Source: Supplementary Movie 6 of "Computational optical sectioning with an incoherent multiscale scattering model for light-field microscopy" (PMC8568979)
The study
Light-field microscopy records a whole 3D volume in one camera exposure, and a computer then reconstructs the volume. The authors developed a reconstruction model, called QLFM, that takes account of out-of-focus light and light scattered by tissue, and tested it in several living animals.

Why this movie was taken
It is a test in mouse brain. An awake, head-fixed double-transgenic mouse (Rasgrf2-2A-dCre/Ai148D) carries the calcium sensor GCaMP6f (brighter when calcium rises) in layer 2/3 neurons of the cortex, imaged through a cranial window with a 20×/0.5 NA objective. The focus was scanned quickly over three planes 50 µm apart, covering about 700 × 700 × 180 µm. Left: traditional LFM reconstruction; right: QLFM. Colour, from black through red to white, gives photon number, with a different scale on each side (0–391 left, 0–223 right). Views marked "s.d." show the standard deviation over time; other views show single time points with a clock in seconds, played at 4× speed. Scale bar 300 µm.

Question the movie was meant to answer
How do the two reconstructions of calcium signals in the mouse cortex compare across the volume?

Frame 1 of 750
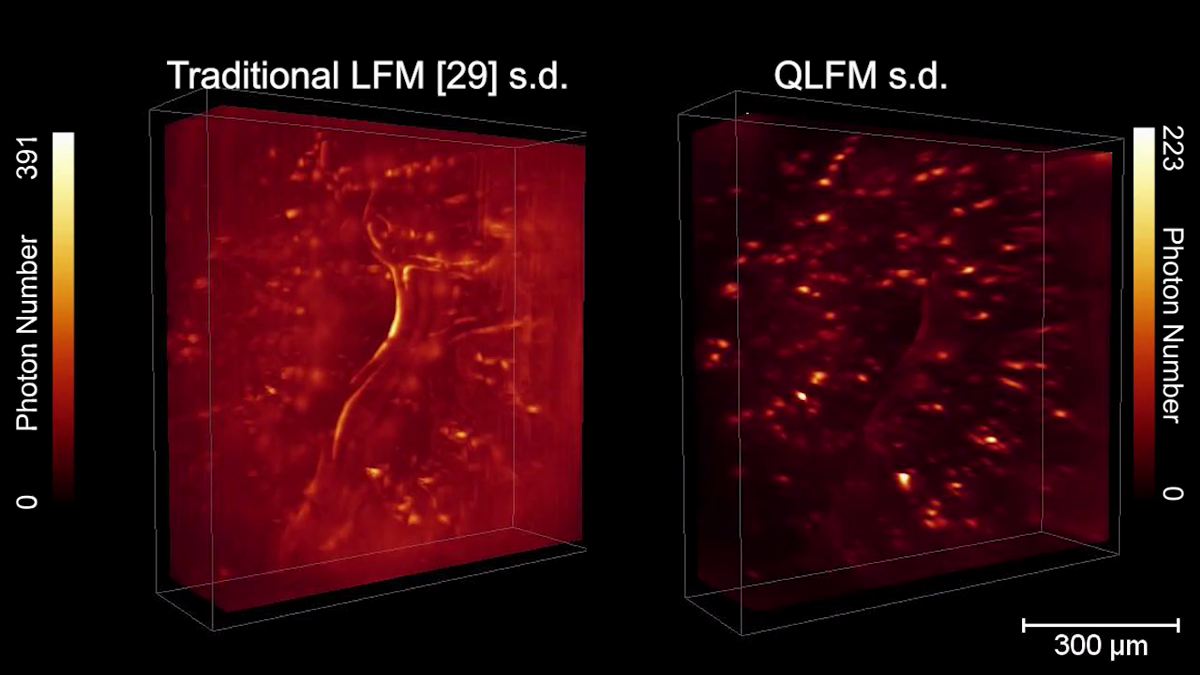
The system is layer 2/3 of an awake mouse's cortex, where excitatory pyramidal neurons exchange signals with neighbours and other cortical areas, within a neuropil of dendrites and axons supplied by blood vessels. When a neuron fires, voltage-gated channels admit calcium; calcium binding to GCaMP6f's calmodulin domain brightens it within tens of milliseconds, and the signal fades over some hundreds of milliseconds as calcium is cleared. The sensor therefore reports spiking indirectly. The recording asks whether activity can be assigned to individual cells through scattering tissue about 180 µm deep.

This opening view sums up fluctuation over time, so it shows which sites varied, not which neurons are firing together now. In the QLFM volume, scores of compact spots, probably cell bodies, are scattered among quieter tissue, and their unequal brightness suggests differing calcium transients, though sensor level and depth also matter. Their streaked shape is probably poorer resolution in depth.

A branching vessel dominates the traditional reconstruction but is barely visible in QLFM. Vessels should not carry this neuronal sensor, so its bright edges probably reflect pulsation, brain motion or changing absorption by blood. The traditional volume's diffuse haze likely mixes neuropil signal with scattered, out-of-focus light, hiding weaker cells.

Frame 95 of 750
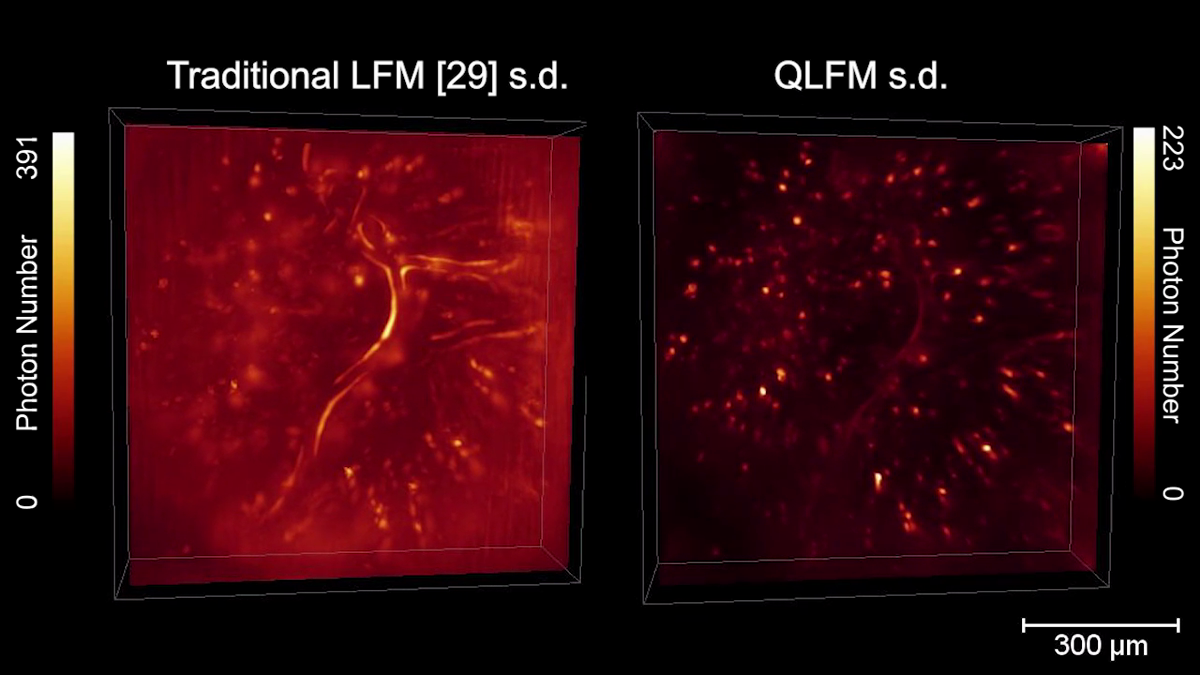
The cortex itself shows no new activity here: this is still the same summary of fluctuation over time, turned until we look nearly straight through the layer's depth, so no neuron has fired, moved or fallen silent between these views.

The turn does reveal tissue architecture. Many of the QLFM spots that were streaks now look compact and roughly round, as pyramidal cell bodies should, while those toward the margins still stretch outward along the line of sight. That favours depth blur of cell bodies, though apical dendrites also run along depth.

Two active sites that overlapped the vessel's branch point separate sideways from it, so they lie at a different depth, not in its wall. The sideways shifts place the vessel close to the volume's far face and most active sites roughly 50 µm nearer to us. That is what we would expect of a surface vessel above layer 2/3 cells, seen from the deep side, although nothing labels which face is the brain surface. Its paired bright margins around a dimmer core still fit motion or changing blood absorption better than neuronal calcium.

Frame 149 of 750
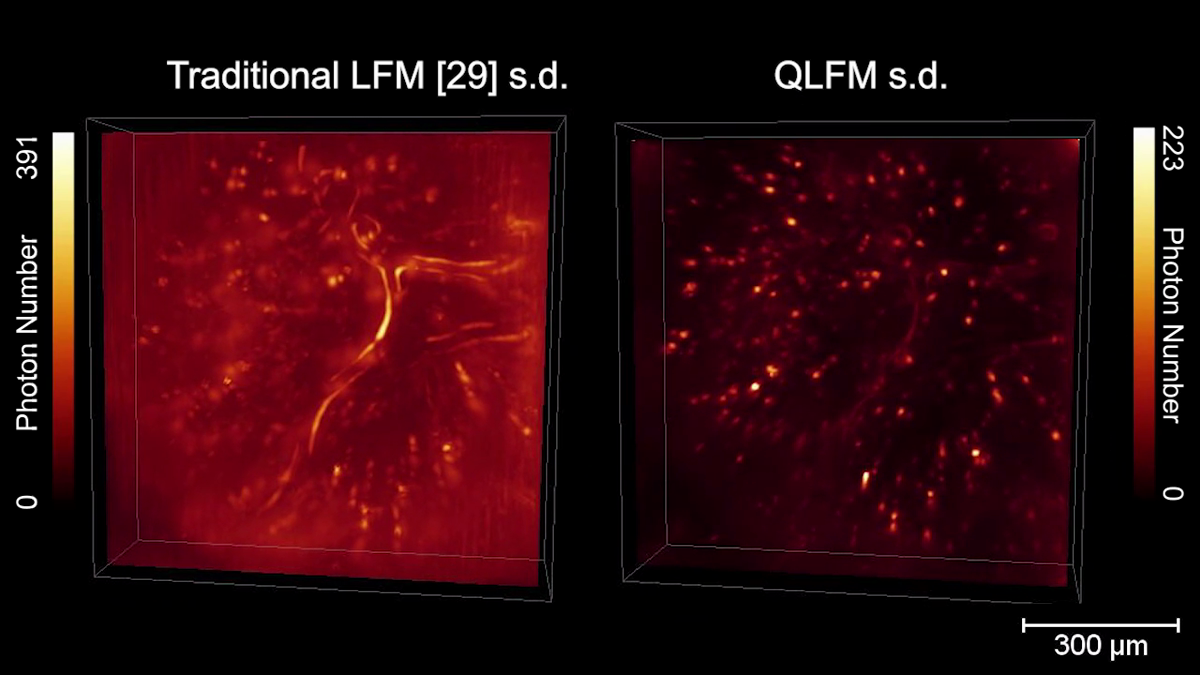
The cortex shows no new activity here. This is still the summary over time, with the volume turned slightly further, so shifts between sites reflect their depths and not cells moving or firing.

The turn does separate neighbouring sites. Beside the vessel's branch point, what looked like one active spot in the traditional volume opens into a close pair, probably two cell bodies stacked at different depths. Streaks near the margins shorten or lengthen as the view changes, as anything elongated along depth would.

The QLFM sites are also sparse. Mouse cortex holds very roughly 100,000 neurons per cubic millimetre, so this volume should contain thousands, yet only about 110 distinct sites stand out. Layer 2/3 pyramidal cells are known from other work to fire sparsely (PMC6370338), which fits. Weak activity is also easily missed: in GCaMP6 mice under typical population imaging, only a minority of one- and two-spike events were detected (PMC8060029). Incomplete sensor expression could also thin the count, and a summary cannot separate these.

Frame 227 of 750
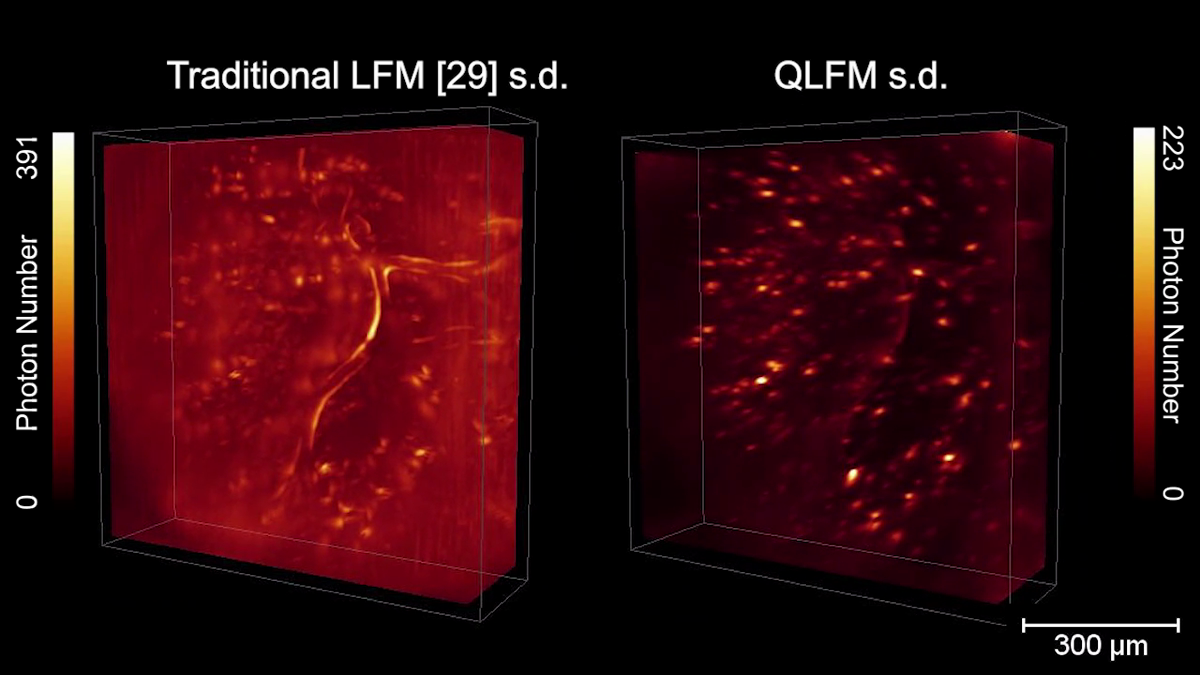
The neurons' activity record is unchanged: this is still the summary over time, now turned more obliquely, so sites that slide past one another lie at different depths rather than moving or firing.

From this angle, many QLFM sites stretch in a similar direction, roughly along the depth axis, while streaks beside the vessel's side branches in the traditional volume shorten into compact spots. In oblique views a typical QLFM site measures about 12 µm across but about 30 µm along depth. Pyramidal apical dendrites also run along depth, toward the brain surface, so direction alone cannot exclude them. The short, spindle-like form shared by so many sites, with the width of a cell body, favours blurred cell bodies.

Active sites remain sparse along the vessel's trunk in QLFM, where the tissue looks especially dark. Haemoglobin absorbs both GCaMP's excitation and its emission, so a surface vessel would probably shadow the neurons beneath it. That gap therefore need not mean silent cells, although the vessel itself also displaces tissue.

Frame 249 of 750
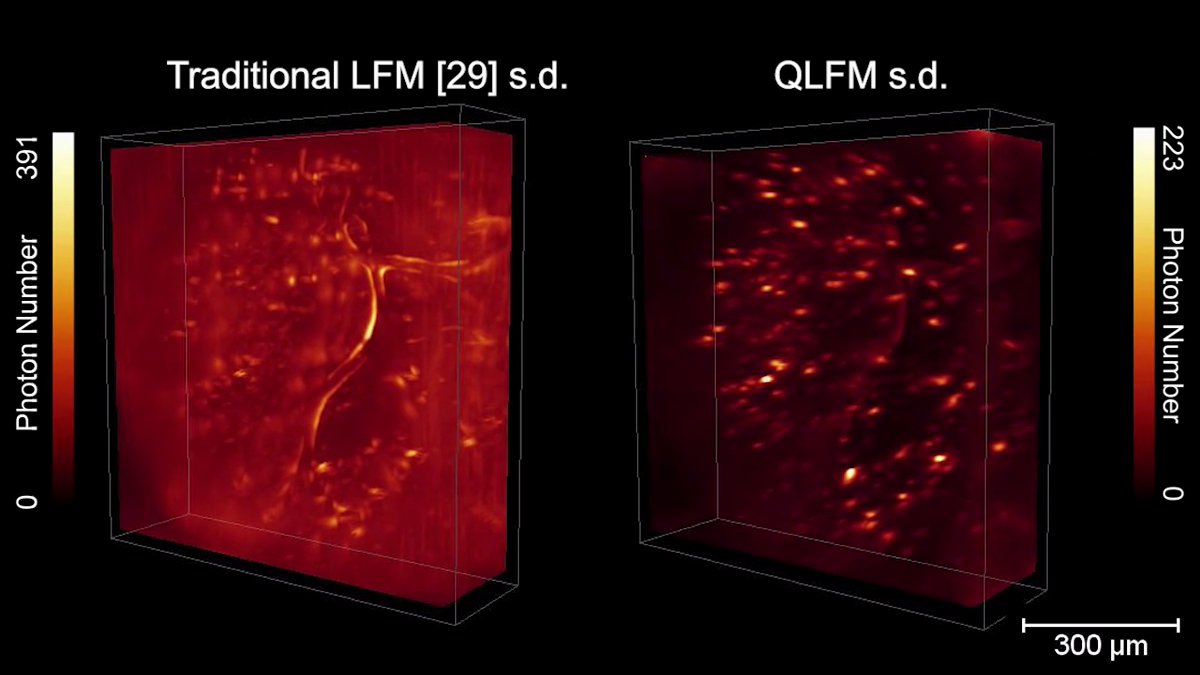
The cortex still shows no new activity: this remains the summary of fluctuation over time, and the view has only turned a little further. The strongest sites keep their relative brightness as they shift together, as a fixed map of past activity would.

A quiet patch beside the vessel's lower trunk persists in both reconstructions, bordered by active sites, so it probably reflects the tissue and not one method's errors. The patch looks wider than the trunk's paired bright margins, so a shadow cast straight down by that narrow vessel may not explain all of it. A broader vessel overhead, cells without the sensor, or neurons that rarely fired could contribute.

QLFM also retains a faint arc along the upper trunk. Some fluctuation there is therefore probably real, from blood flow, pulsation or brain motion, although both reconstructions share the same raw data and could share an artefact.

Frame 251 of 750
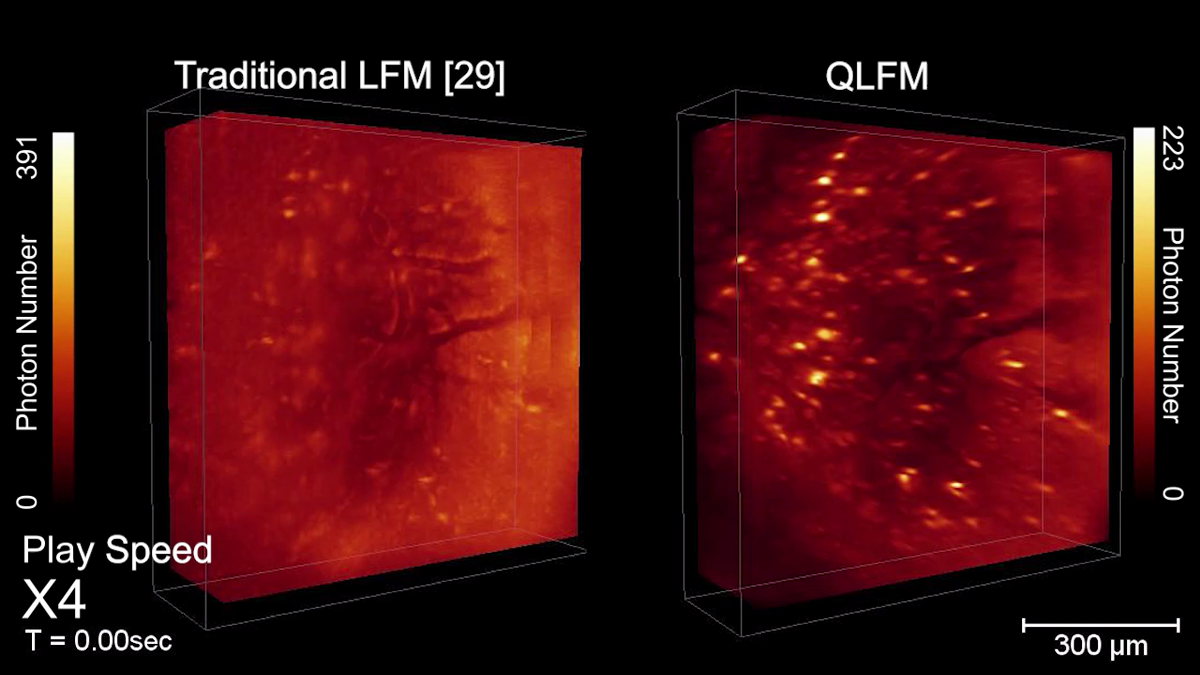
The movie now leaves the summary for the cortex at one moment, clock at zero, seen from another angle. Brightness here combines each neuron's resting GCaMP6f signal with any transient under way, so the bright compact sites in QLFM may be firing cells or simply cells with more sensor or more resting calcium. Only later time points can separate these. The diffuse glow between them, probably neuropil plus scattered light, is stronger than in the summary, as a fairly steady background would be.

Blood vessels now stand out as dark channels, as expected for sensor-free, light-absorbing blood. A dark branch running to one side, inconspicuous in the summary, appears in both reconstructions and joins a broad dim zone around the trunk. The quiet patch noted earlier is probably this zone, so low fluctuation there need not mean silent neurons: less light returns from it at all. Vascular shadowing or sparse sensor expression could each explain that. In simulations, tissue directly under even a large surface vessel still received substantial light (PMC7647397), so one vessel is unlikely to black out so wide an area.

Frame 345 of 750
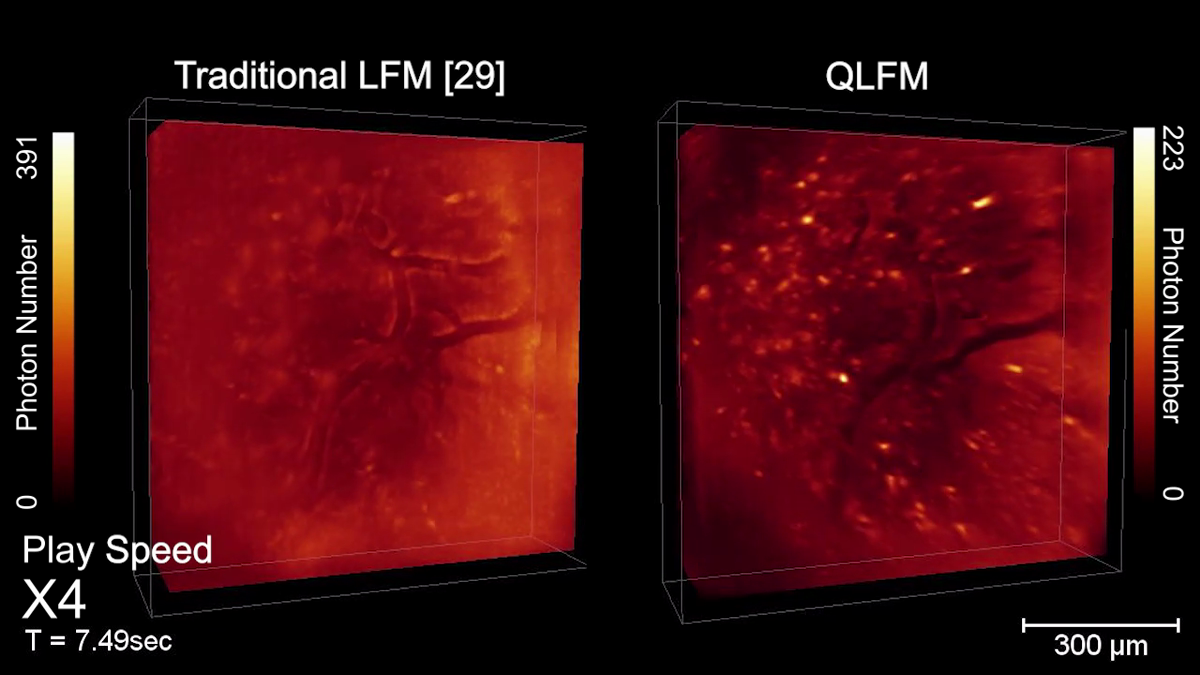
The layer 2/3 network is in a very active spell, with many neurons brightening and dimming in turn, so much of the earlier brightness was transient calcium, not fixed sensor level. Of about 110 QLFM sites mapped in the summary, roughly half become strongly bright at some point in each of the first few two-second stretches. A cluster beyond the vessel's lower trunk flares near 1.25 s and is dimmer about a second later. Sites near the upper trunk and the volume's margin are bright near 4.93 s, then a pair beyond the side branch near 6.21 s. Transients typically last about 0.4 s at half height, near what GCaMP6f allows after a short burst, so sites bright in successive views probably fired again or have a high baseline.

The spell is already waning: at 0 s about 30 sites are strongly bright at once, by about 7.5 s about half as many. The turn of the view does not explain this, because the summary kept its sites equally bright through the same turn. A change in the animal's arousal or movement, a response to the light coming on, or plain fluctuation could; some bleaching may add to it.

The turn probably does explain the vessel network's clearer outline. The vessel's paired bright margins persist in these single moments, so my earlier explanation by motion or changing absorption is insufficient: they may partly be reconstruction artefacts at the vessel's edges.

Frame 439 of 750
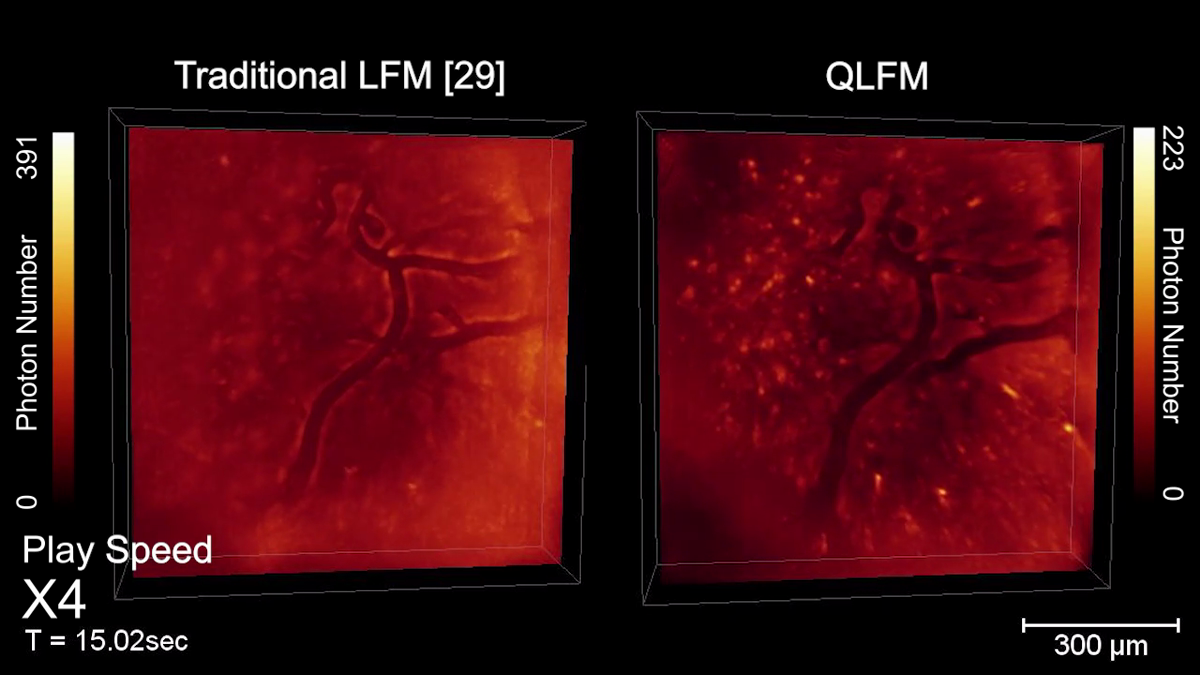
Population activity in layer 2/3 keeps falling through this interval, while individual neurons still fire in brief, scattered episodes. By 12-15 s about ten mapped sites are strongly bright at any moment in QLFM, against about twenty over the first eight seconds. The summary showed no such loss through the same turn, so this is a drop in calcium signal, probably mostly fewer spikes with some bleaching.

The bright cell beside the lower trunk peaks at about 7.5 s and is back at baseline by 8.77 s, when a pair beyond the side branches and a cell near the opposite margin flare. Another, at the dim zone's upper edge, peaks near 10.4 s and is gone by 11.34 s, so active neurons reach at least that border. Such flares fit short spike bursts followed by calcium clearance.

Other cells behave differently. A second cell near that margin brightens at 8.77, 11.34 and 13.74 s, dimming between, so it probably fired repeatedly. A site near the trunk's lower end stays strongly bright from about 10 to 12.5 s, far longer than a single transient, then falls to under a quarter of that by 14.4 s and rises again at 15.02 s. This cell therefore switches between sustained firing and near silence, and a high resting calcium level does not explain it.

The vessel sharpens gradually in both reconstructions as the view turns, which need not mean it dilated.

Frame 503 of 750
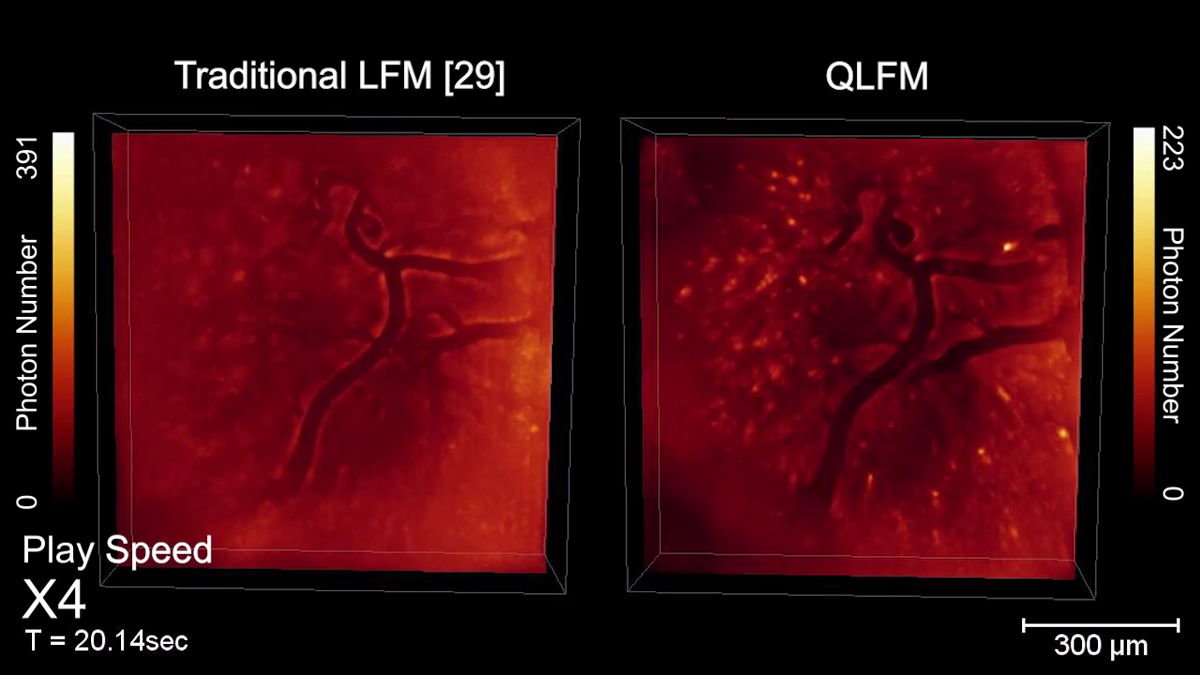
Layer 2/3 neurons keep flaring singly at a lower overall rate than before: about six mapped sites are strongly bright at any moment. In QLFM, the cell at the trunk's lower end, which had restarted at 15.02 s, stays bright to about 16 s and is near baseline by 17.3 s; this fits a renewed bout of firing lasting about a second.

Several cells fire in turn afterward. A streak beyond the lower side branch, bright at 15.02 s, fades and brightens again at 18.38 s. At the margin opposite the side branches, one cell is bright at 15.82 s, weakens, then strengthens at 19.34 s as a neighbour flares; both have faded by 20.14 s, when a cell beside the upper side branch lights up. Losing the signal within about 0.8 s fits GCaMP6f as calcium is cleared.

The traditional volume shows that last flare only weakly, as a small rise on a bright background, though it does register a repeatedly active cell near the side-branch margin.

Seen nearly face-on, the vessel trunk is about 25-30 µm wide and shows no clear change in calibre. The dim zone beside it is much wider than the trunk and returns about 60% of the light of tissue further away. Blood 200 µm thick would pass about 6% of the light (PMC7647397), so by the same law a vessel this thin should pass roughly two-thirds per crossing. It could contribute to the dimming but is unlikely to explain so broad a zone alone; sparser sensor expression may add to it.

